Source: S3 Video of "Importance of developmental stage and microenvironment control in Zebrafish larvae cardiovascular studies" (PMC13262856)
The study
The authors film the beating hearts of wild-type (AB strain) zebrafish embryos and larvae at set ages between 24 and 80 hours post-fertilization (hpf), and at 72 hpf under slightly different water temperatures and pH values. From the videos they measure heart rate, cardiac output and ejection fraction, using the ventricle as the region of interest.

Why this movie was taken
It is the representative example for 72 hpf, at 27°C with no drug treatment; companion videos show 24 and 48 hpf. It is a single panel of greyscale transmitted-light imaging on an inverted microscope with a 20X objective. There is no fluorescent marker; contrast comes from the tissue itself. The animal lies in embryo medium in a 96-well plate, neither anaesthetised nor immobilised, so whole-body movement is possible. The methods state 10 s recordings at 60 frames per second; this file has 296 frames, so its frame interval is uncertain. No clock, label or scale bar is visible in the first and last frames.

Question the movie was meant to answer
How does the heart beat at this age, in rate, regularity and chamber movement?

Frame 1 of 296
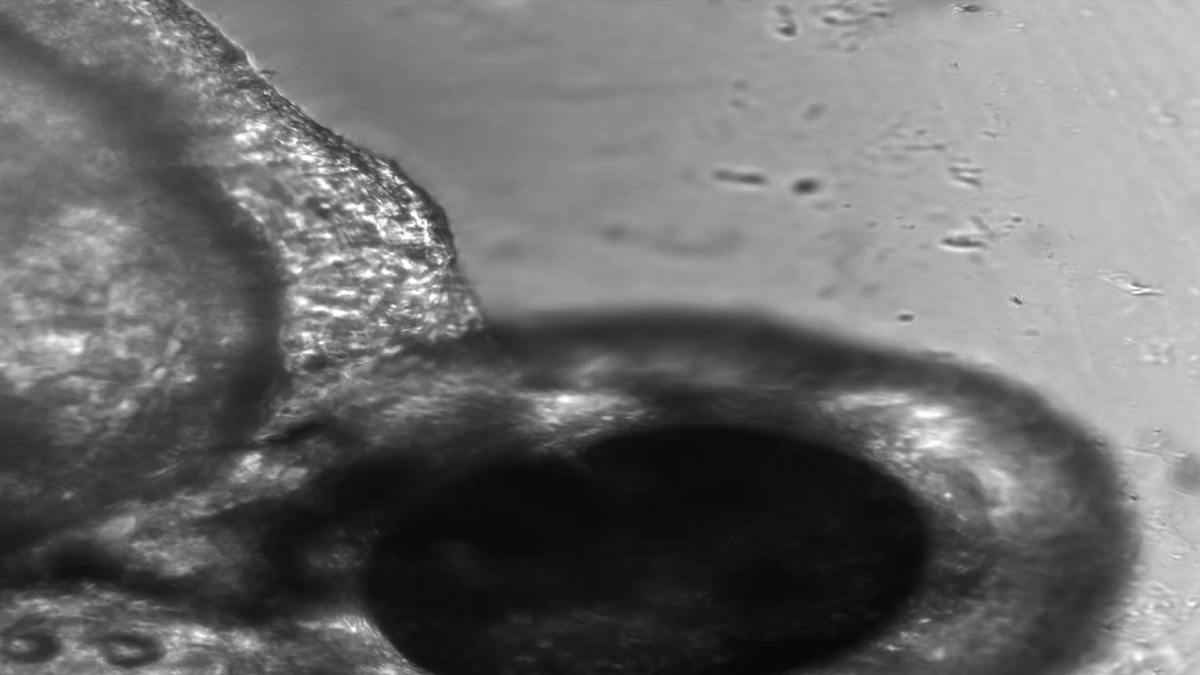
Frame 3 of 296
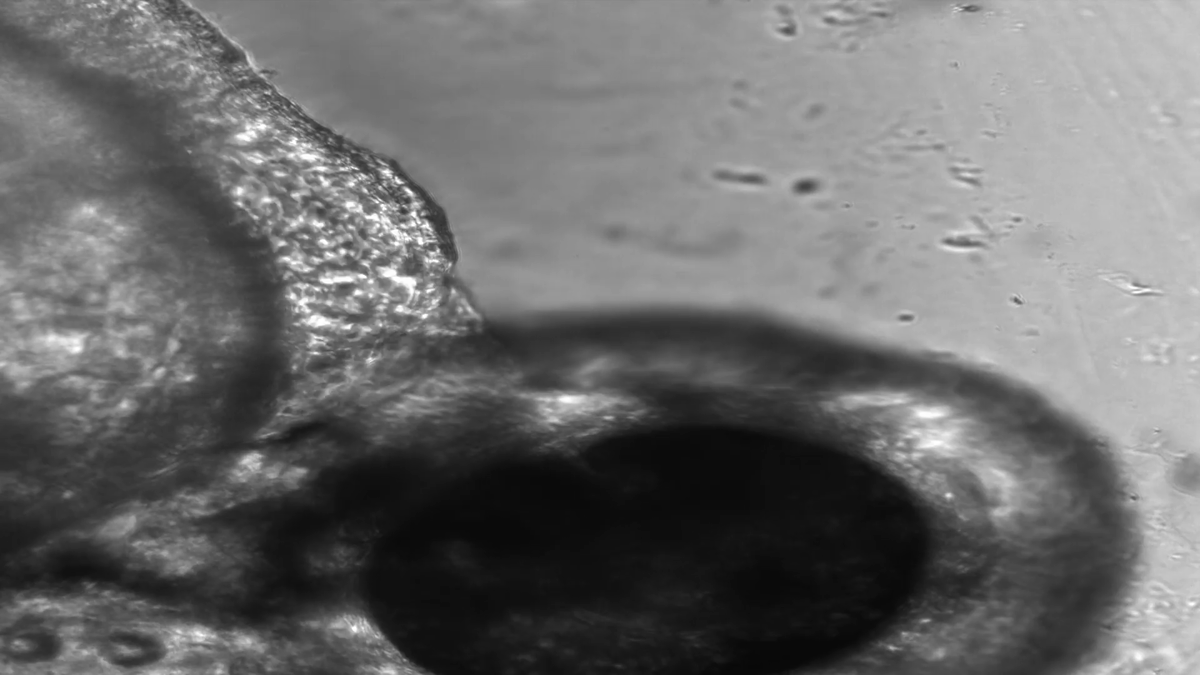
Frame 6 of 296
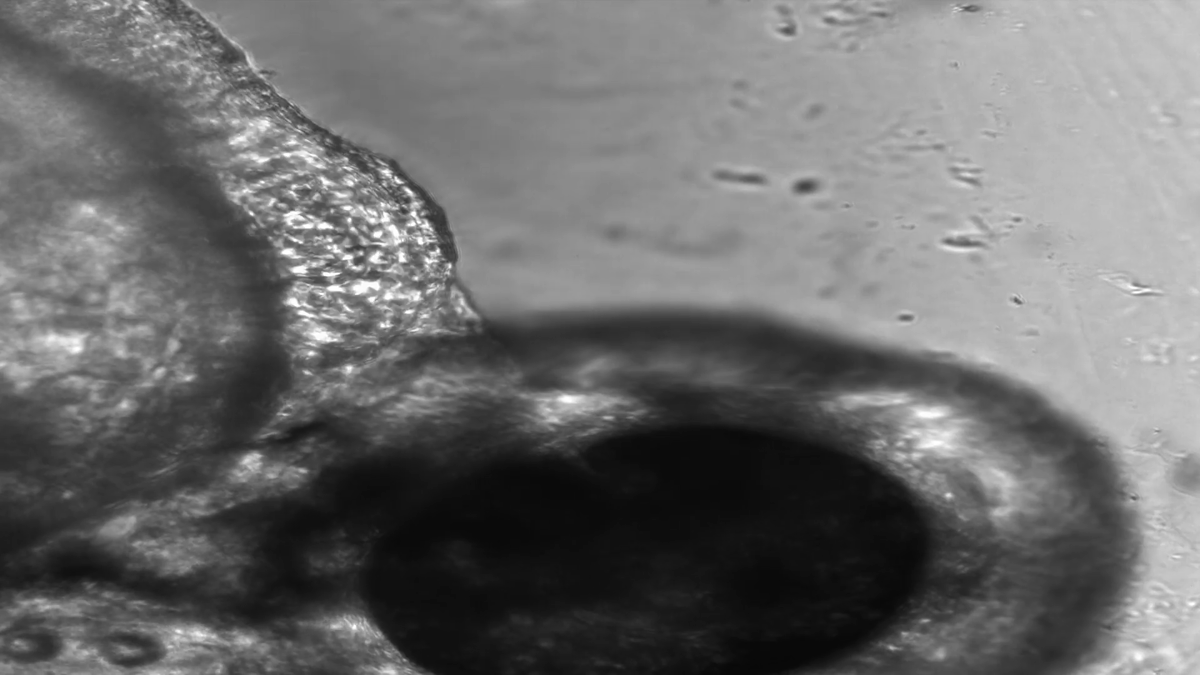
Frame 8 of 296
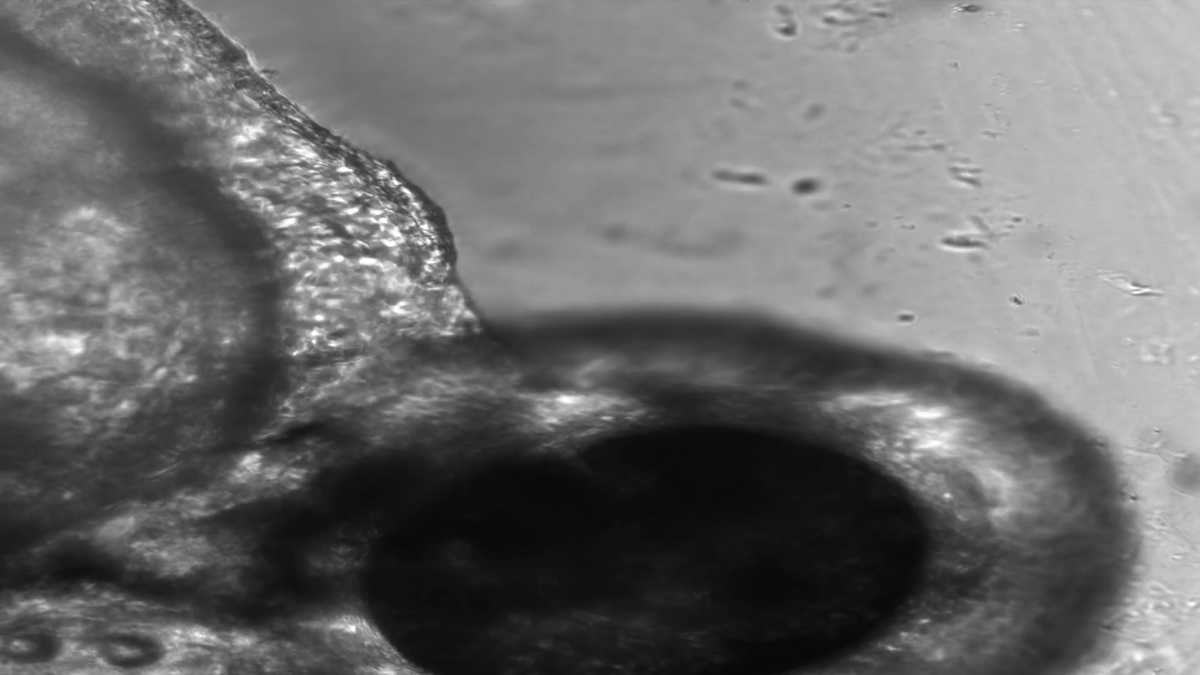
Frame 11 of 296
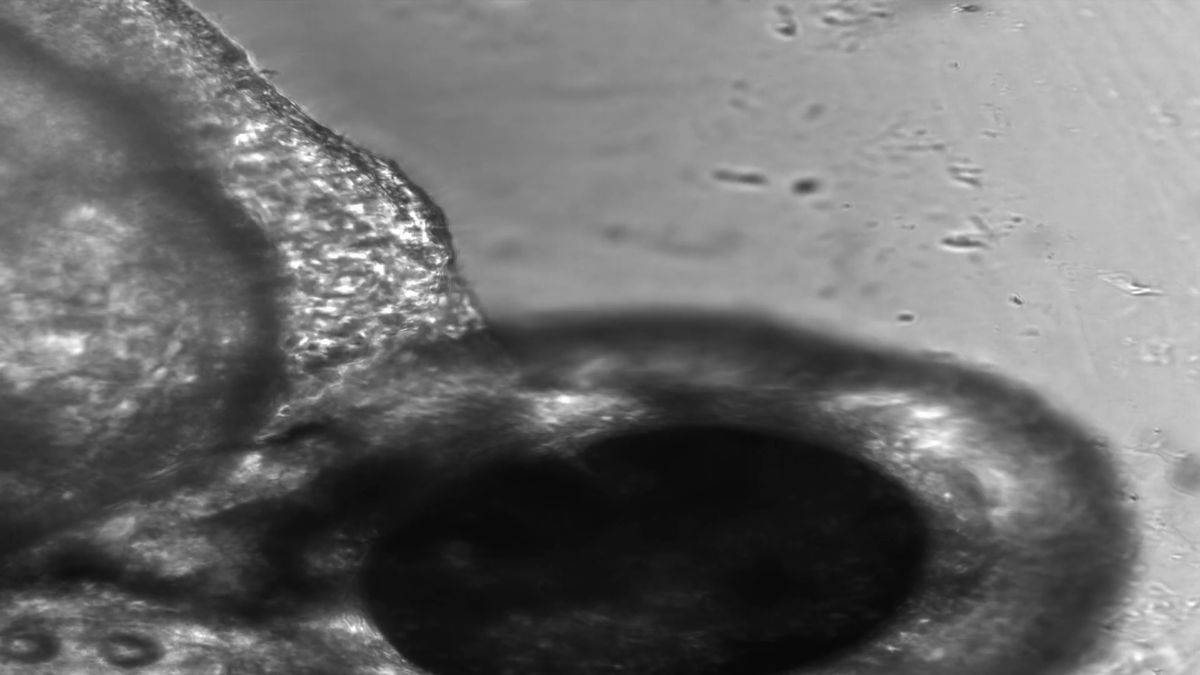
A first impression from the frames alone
The beat phases in the notes may be reversed: the rounding mass could be ventricular systole and the abrupt change rapid relaxation. The notes read the slow rounding toward the head (frames 1-6) as ventricular filling and the abrupt change at frames 6-8 as contraction. Several observations also fit the opposite order. During the rounding, the mass looks dense and compact, a pale gap opens in the corner between skin and head, and the skin above sinks inward. In the kymograph, the bright grain retreats from the skin over about six frames and returns in about three to four, in every beat. A shortening ventricle would be expected to become rounder and denser and to leave space around it, and a heart that loses blood should draw the thin pericardial wall in. The fast return would then be early relaxation and refilling. The movie does not settle which order is right, but the choice decides which frames count as full and empty, and so the sign and value of ejection fraction.

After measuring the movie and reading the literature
Vein backflow suggests heart-phase labels were reversed
In one film of a three-day-old zebrafish, blood in the feeding vein runs toward the heart during the slow rounding and backward at the abrupt change in 27 of 28 beats, so the slow part is probably ventricular emptying and the abrupt part the atrium contracting, although the film cannot show for certain which chamber is the rounding mass.

What could not be tested comes first: this unlabelled film shows neither the outflow nor a chamber wall that can be outlined, and head vessels gave no usable arterial timing. Chamber identity is therefore inferred, from one animal and 28 beats.

The reader asked whether the slow rounding is ventricular systole and the abrupt change refilling. The best clock is the large vein entering from the upper left. Its blood runs toward the heart from about frame 9.4 to 5.4 of each 10.3-frame beat and backward from 5.4 to 9.4. Reversal at 7-9 occurs in 27 of 28 beats; forward flow at 10-4 in 28 of 28. A downstream box agrees. Backflow is expected when the atrium contracts, so the abrupt change probably contains atrial systole (80%) and the rounding mostly ventricular systole (70%).

My first measurement seemed to oppose the reader: the whole mass appeared to expand while rounding. That claim is withdrawn. Its 1-1.7% per frame is no larger than still yolk and water boxes give (up to 1.1 and 1.6%). Split into parts, the mass is not one object. The upper part expands with venous inflow and shrinks at the abrupt change, 28 of 28 each. The lower disc does the opposite, shrinking early in 28 of 28 and expanding late in 24 of 28. The region under the head edge moves with the disc, 28 of 28. Peaks of 3-7% per frame exceed the controls, and cell-suppressed averages keep the main signs. But a smaller disc box shrank early in only 20 of 28 beats, and its averaged version did not show that shrinkage. Moving blood is not wall.

The likeliest layout (about 50%) is atrium above, ventricle below and partly under the head, with the plane between them sliding toward the head as the ventricle empties. The corner and skin fit only loosely: the corner stays open to frame 8.7 and the skin moves 1-2 pixels, not in unison.

In the 48 hpf film the ventricle shrinks for about half the beat and the atrium contracts briefly, 24 of 24 beats. Venous flow was not tested there.

The physiology is known: in labelled larvae the chambers alternate and atrial contraction mainly fills the ventricle (PMC8771564). All six data figures of the source are bar charts without phase or outlines. Since end-diastole is taken as the largest area, swapped labels would not change the sign of ejection fraction; a misplaced outline could change its value, but the authors' outline is not shown.

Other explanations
1. The whole grain mass is atrium and the ventricle is only the region under the head (my earlier reading). FOR: the region below is in antiphase in 28/28 beats; whole-mass sign 28/28. AGAINST: whole-mass amplitude is no larger than control boxes, and the lower disc moves with the region below. About 20%.
2. Earlier notes: the mass is the ventricle, filling at 1-6 and ejecting at 6-8, with the bulbus below. FOR: the upper part does expand then shrink; an expanding bulbus would be in antiphase. AGAINST: venous reversal during the supposed ejection in 27/28 beats; contraction lasts only about a third of the beat, unlike S2's ventricle. About 15%.
3. The whole mass is ventricle in systole while rounding (the reader's strongest form). FOR: phase order and lower-disc convergence (early 28/28). AGAINST: the upper part does the opposite in 28/28. About 10%.
4. Apparent expansion/shrinkage comes from blood streaming or out-of-plane motion, so boxes say nothing of chamber size. FOR: texture is mostly cells; still controls reach 1-1.6%/frame. AGAINST: cell-suppressed frames keep the main signs. About 5% as sole account; the venous reversal would survive it.
5. Acquisition artefact. AGAINST: no near-duplicates, two motion methods agree. Under 2%.

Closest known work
Nearest: PMC8771564 (opened), calcium and contraction in 3 and 5 dpf zebrafish. Same: chambers alternate; atrial contraction is the main determinant of ventricular filling. Differs: labelled heart; no venous backflow in the passages read. Left as new: only the phase reading of this unlabelled film and its venous reversal, in one animal.
PMC2773122 (opened): reversing flow, strongest at the atrioventricular canal, used with the beat. Differs: intracardiac, not venous.
PMC8533103 (opened): lateral 72 hpf videos with separate atrial and ventricular ROIs. Differs: rhythm only in the passages read.
PMC11346936 (opened): medaka retrograde flow at the atrioventricular canal and outflow. Different species and sites.
Searches for zebrafish venous backflow gave no direct match in titles and openings; that is not proof of absence.

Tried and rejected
Whole-mass size as proof of filling: withdrawn after control boxes. My first draft also set aside the small lower-disc box that disagreed; it was re-run as a test in a check and changed the conclusion. Arterial timing from head-vessel motion: inconsistent peaks. Residual optical flow in the head: spurious uniform field. Mean brightness of the mass: too weak. Box method on S2: ventricular and atrial shrinkage recovered in 24/24 beats each, control boxes mostly within 0.6 with maxima of 1.2%/frame, but fast ventricular filling is under-read and bin 18.8 is ambiguous for the ventricle (10/24 negative). Blinded outlines were not attempted because no continuous chamber wall could be followed.

